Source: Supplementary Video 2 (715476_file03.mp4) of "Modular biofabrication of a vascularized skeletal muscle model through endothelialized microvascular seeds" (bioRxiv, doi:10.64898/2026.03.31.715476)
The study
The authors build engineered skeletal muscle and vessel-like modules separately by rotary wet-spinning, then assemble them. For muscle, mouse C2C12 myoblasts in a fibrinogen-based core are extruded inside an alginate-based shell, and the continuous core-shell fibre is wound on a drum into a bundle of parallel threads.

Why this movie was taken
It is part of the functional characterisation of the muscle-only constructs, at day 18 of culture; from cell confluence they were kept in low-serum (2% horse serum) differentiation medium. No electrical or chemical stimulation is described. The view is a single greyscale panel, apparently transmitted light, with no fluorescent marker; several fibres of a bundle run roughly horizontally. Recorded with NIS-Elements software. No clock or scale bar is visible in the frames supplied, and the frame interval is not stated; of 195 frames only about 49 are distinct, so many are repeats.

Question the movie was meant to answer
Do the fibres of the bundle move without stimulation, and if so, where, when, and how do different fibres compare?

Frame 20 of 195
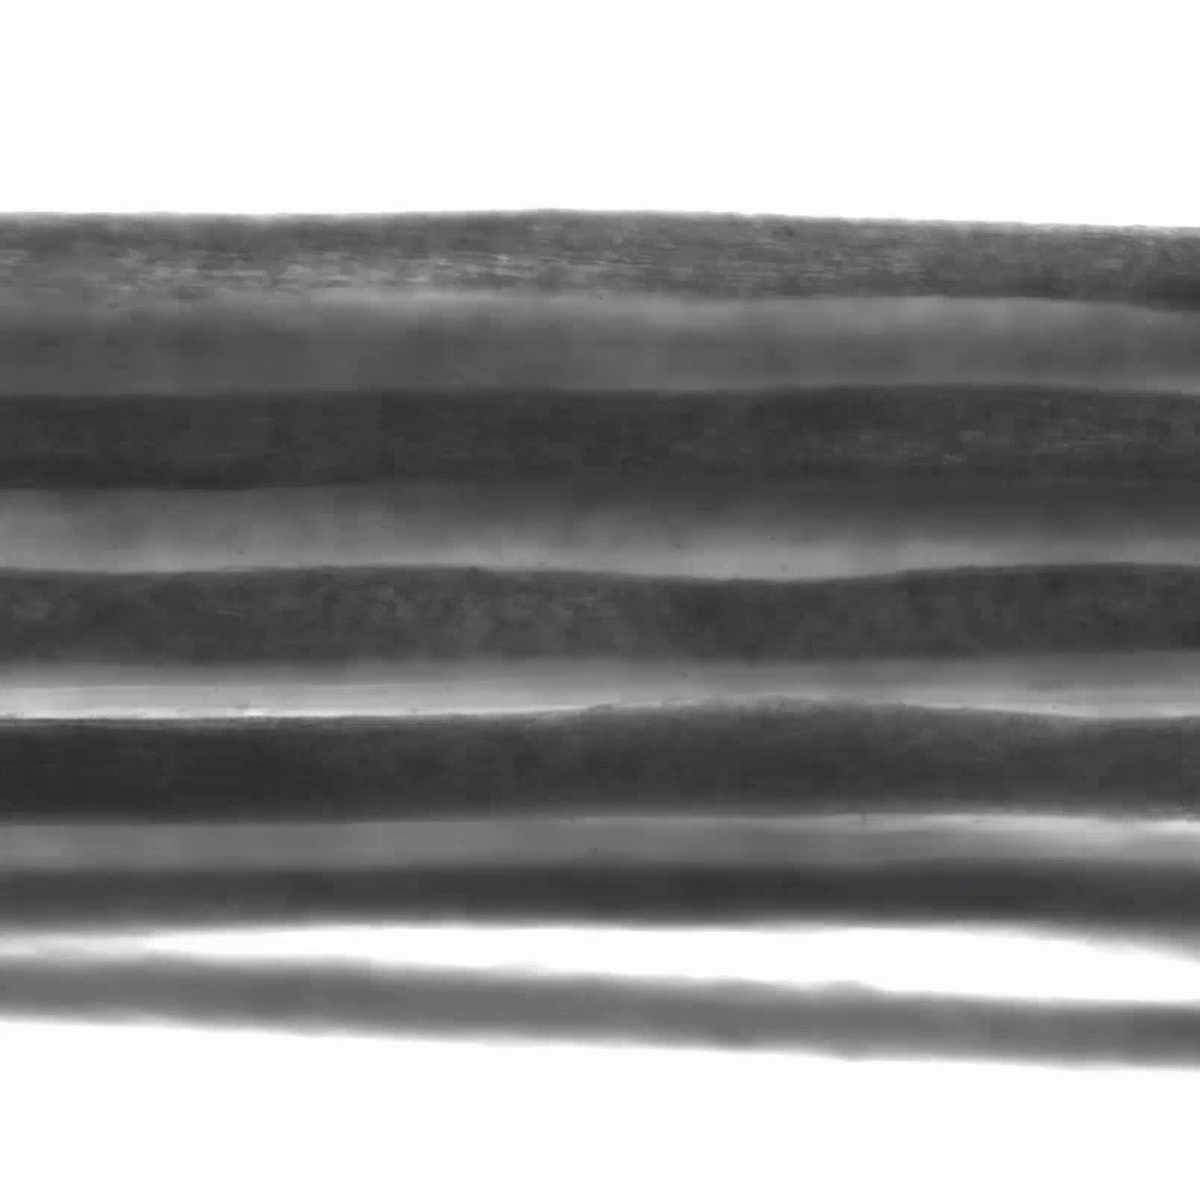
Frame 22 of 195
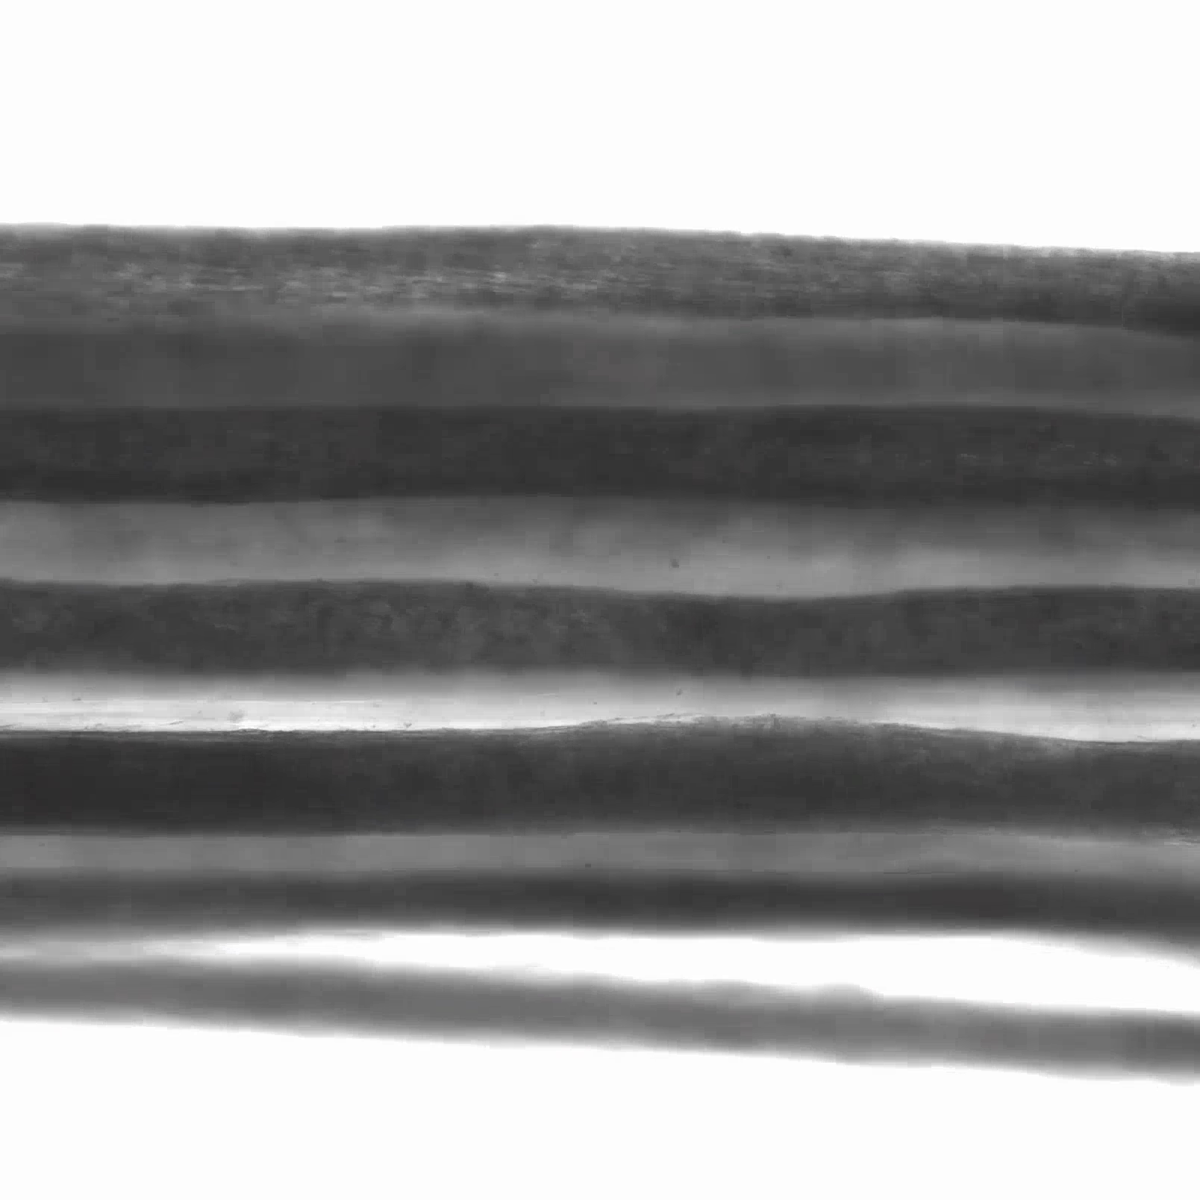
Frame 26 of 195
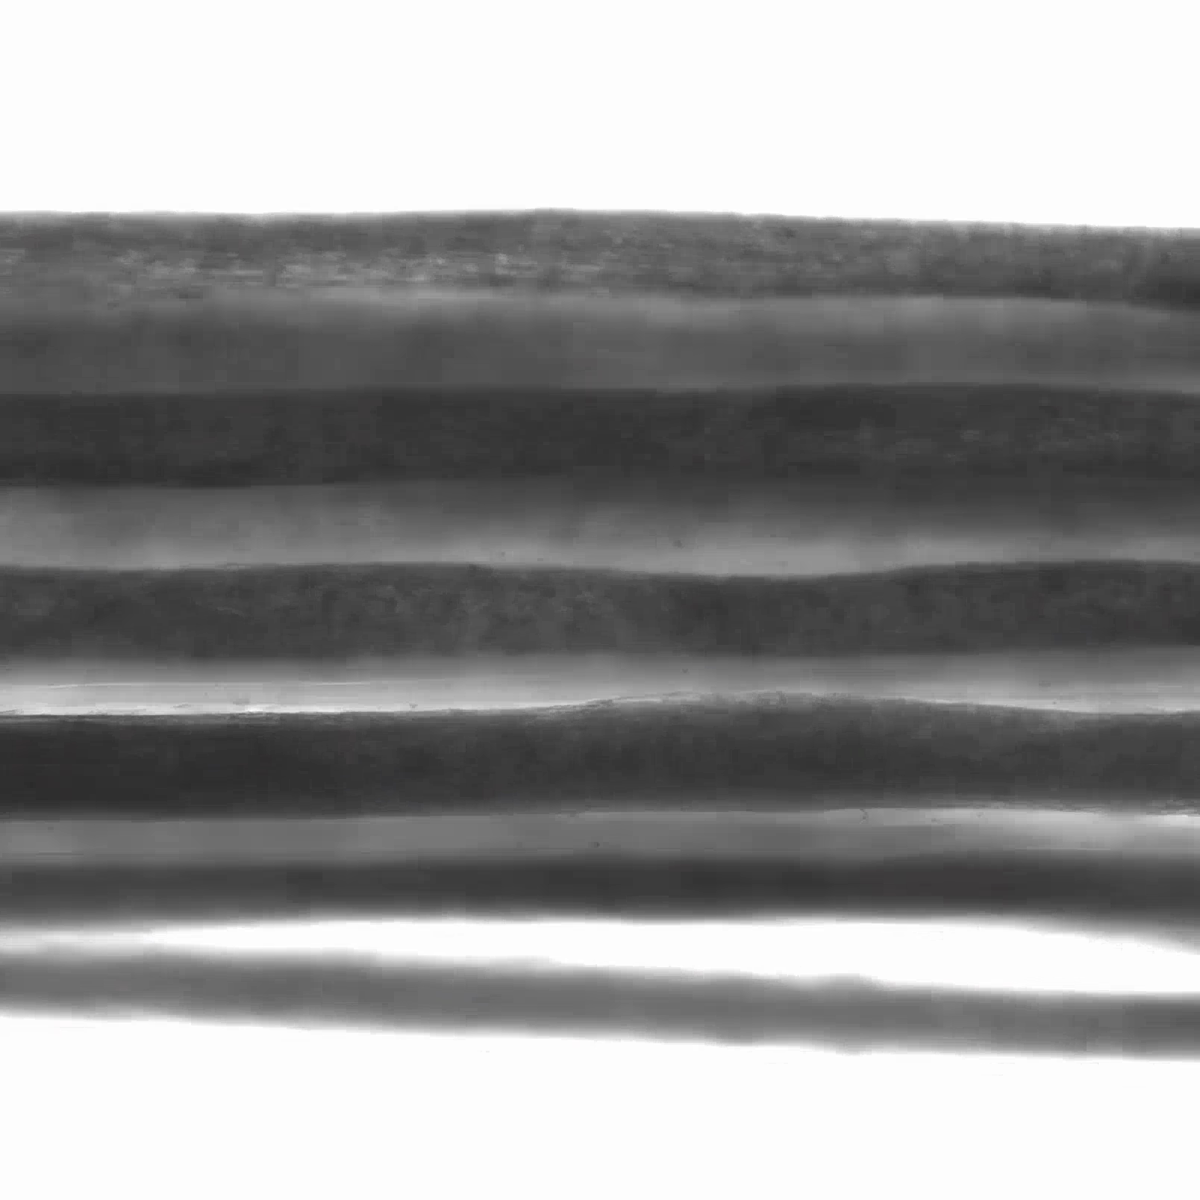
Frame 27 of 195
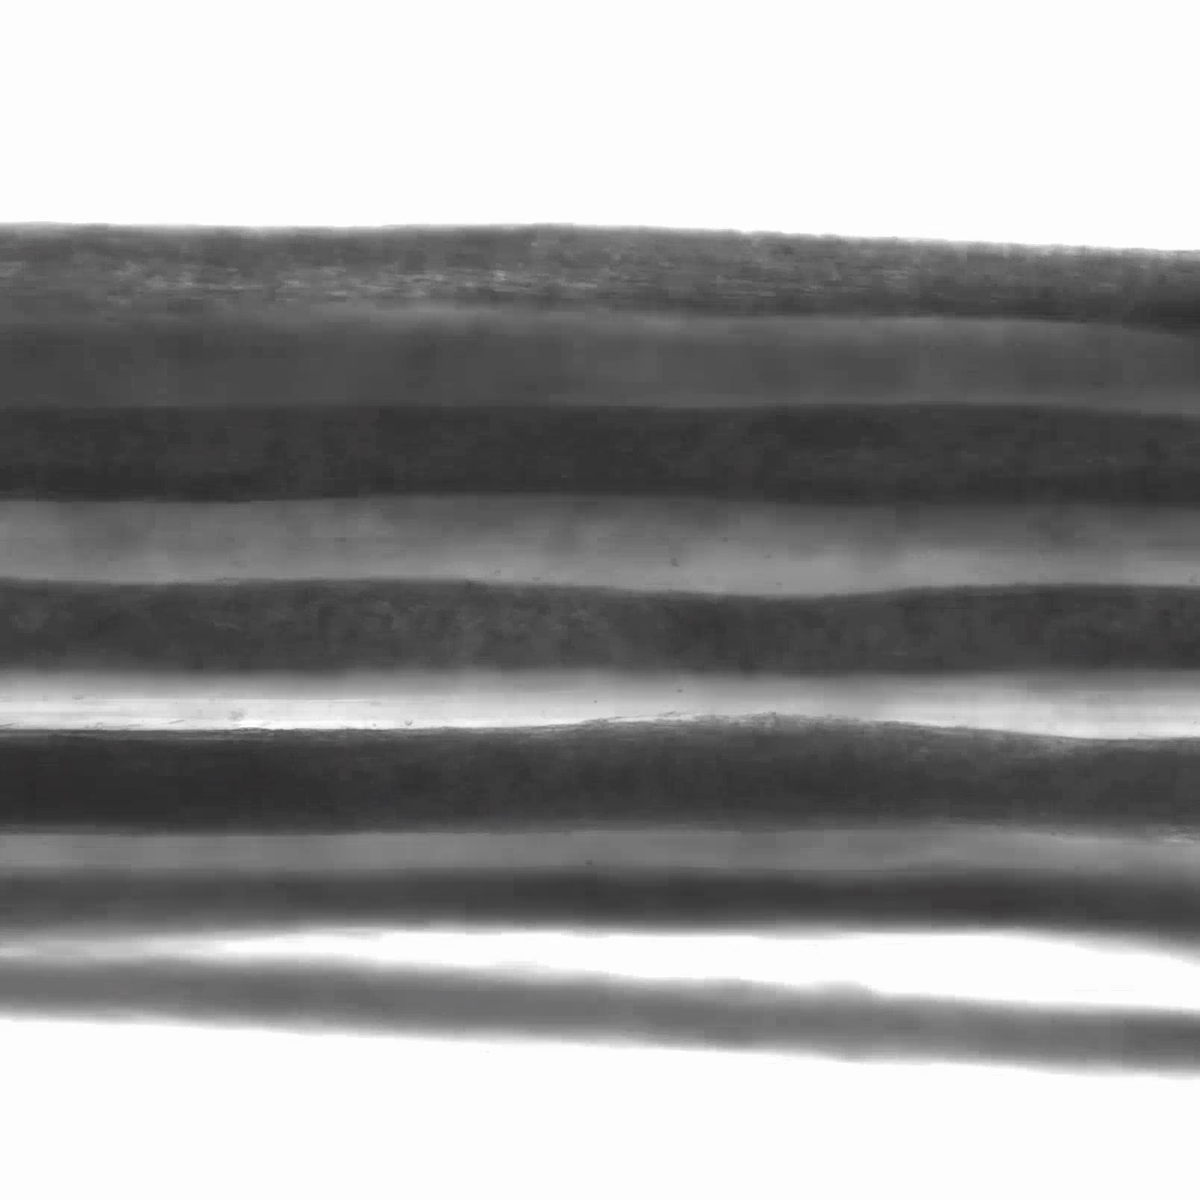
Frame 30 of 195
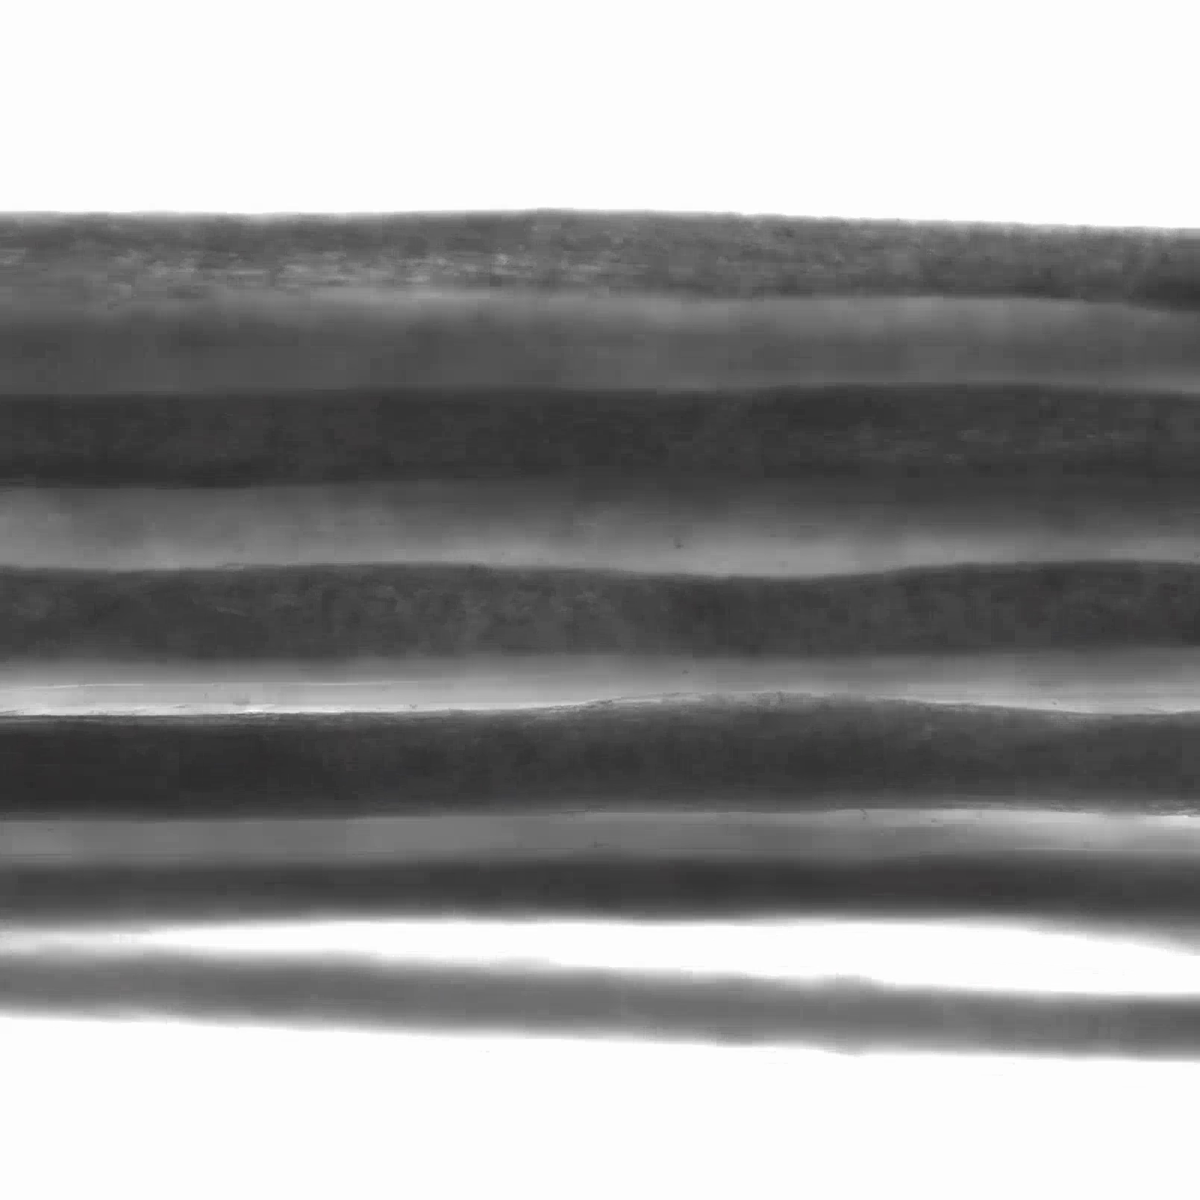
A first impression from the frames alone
The rhythm seems to quicken into one held contraction and then resume more slowly, unlike a simple fixed-rate pacemaker. Seen: jerks begin at frames 20, 26, 30 and 34, the last grows into a contraction held to about frame 46, and later jerks begin at 50, 54, 59, 64 and 68. The gaps are 6, 4 and 4 before the hold and 4, 5, 5 and 4 after it; earlier full-clip notes give almost exactly five in the last third. The twitch phase gives a finer clue: frames 59 and 64 catch the twitch progressively later than 54, while 68 catches it earlier. A steady period just below five frames would do this. Such a period fits poorly with the two consecutive four-frame gaps before the hold. Inference: excitability may have built up, fused into a burst and then settled to a slower rate. In other excitable cells, bursts with later slowing can come from calcium load, pump current or channel inactivation. Few cycles and whole-frame timing make this tentative.

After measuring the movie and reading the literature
Beat rate wanders around one held contraction
In one unstimulated engineered muscle bundle the twitches are not evenly spaced, but the one later run of equally fast twitches was not followed by a held contraction, so quickening that builds into a hold is not supported, and the paper already plots this sequence.

Two limits come first. No frame times are published, so even spacing is assumed, and there is one hold in one bundle, so no claim reaches beyond it.

An unstimulated C2C12 bundle lies still, jerks sideways three times, stays displaced for about twelve frames, then beats to the end of the film. The first reader proposed that the rhythm quickens into the hold and resumes more slowly.

I tracked displacement in fifteen regions and timed beats to a fraction of a frame; a second method had 0.07 frame error on synthetic beats. The reader's onsets are right. Intervals are 5.75, 4.05 and about 4 frames before the hold, then 4.63, 4.87, 4.89 and 4.39: four of four longer than the last two before it. The beat is not fixed-rate.

The build-up story is weak. The quickening is one long gap followed by equal gaps, and the early beats fit the common twitch shape less well. Three of 29 post-hold intervals are as short as those before the hold; they form one run, and no hold follows (0 of 1). That shows quickening is not sufficient, from a single counter-example; it does not show it plays no part. The tissue also returns to baseline before the hold, so these twitches are not close to fusing. A dip at frame 39 appears in all fifteen regions.

After the fast run the cycle lengthens to 5.03 frames (SD 0.12, 12 intervals). Post-hold slowing has Spearman 0.62, but neighbouring intervals are correlated, and a block permutation gives p of about 0.02 rather than 0.0004. A lost-frame test gave no beat a clearly better fit, yet was uninformative for three beats of the fast run.

Seen: a wandering beat and one abrupt hold. Untested: the cause. Faster discharge during the hold is inference, and no ionic mechanism was measured.

The paper already describes rest, twitching, prolonged contraction and cyclic contractions and plots them in Figure 3 and, for five fibres, Supplementary Figure 1. Its table implies about 16 frames per second. It does not discuss rate change. Figures 2 and 6 and supplement page 1 hold no contraction data. The other movie is a vessel rendering.

The nearest opened paper reports synchronous spontaneous spiking near 5 Hz, with fluctuating frequency, in aneural mouse myotubes. What is left as new is only the interval list around one hold. An uninterrupted clock through the hold was tried and did not pass. I rate the finding ordinary and mostly already plotted.

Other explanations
1. Excitability builds up, fuses into a burst, then settles slower (first reader). For: longest gap first; 4 of 4 first post-hold intervals longer than the two before it. Against: only 3 pre-hold intervals, no progressive shortening; complete relaxation before the hold; the rate returns to about 4 frames from beat 69 with 0 of 1 fast runs giving a hold. About 0.18.
2. Uneven or lost frames cause the rate changes. For: no timestamps; the lost-frame test is uninformative for beats 73, 77 and 81 and blind in the quiet phase; early beats fit less well. Against: no repeated frames; 0 beats clearly better with a lost frame, three clearly worse. About 0.12.
3. Fixed-rate beat seen through whole-frame sampling. Against: sub-frame intervals 3.78-5.75 against 0.07 frame error; 4.08 mean at 69-85 versus 5.03 late. About 0.02.
4. Stage or medium disturbance causes the hold. Against: same right-greater-than-left pattern as twitches, same rest position afterwards. Sideways displacement is not force or length. About 0.03.

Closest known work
Nearest: PMC6190753 (opened): aneural mouse primary myotubes on microelectrode arrays; same: spontaneous culture-wide synchronous activity near 5 Hz with fluctuating frequency; differs: electrical, 2D, primary cells, no held contraction described in the passages read.
PMC5095645 (opened): rat myotubes, concomitant spontaneous bursts of field potentials with contraction; differs: electrical, 2D, no twitch-to-hold intervals in passages read.
PMC4337710 (opened): human myobundles; spontaneous twitching, tetanus by fusion under electrical stimulation; differs: tetanus is driven.
PMC11670271 (opened) related wet-spinning and PMC7411013 (opened in part) C2C12 on gelatin: no interval data in passages returned. PMC6805901 (search opening only): Myocyter method.
Left as new: only the measured interval sequence around one hold in one C2C12 bundle, itself readable from the paper's own traces.

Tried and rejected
Repeated frames: rejected, 195 of 195 distinct. Fixed rate seen through whole-frame sampling: rejected by validated sub-frame fits. One fibre driving the timing: rejected, five height groups agree, mostly within 0.2 and at most about 0.3 frame. Twitch summation at 4-frame spacing: rejected, return to baseline between beats. Lost frames: tested, not supported, not fully excluded. Search-range saturation of band Rf4 during the hold: repeated with 80 pixels, peak 48 pixels, conclusions unchanged. Naive trend p value: replaced by block permutation. Running clock through the hold: did not pass.

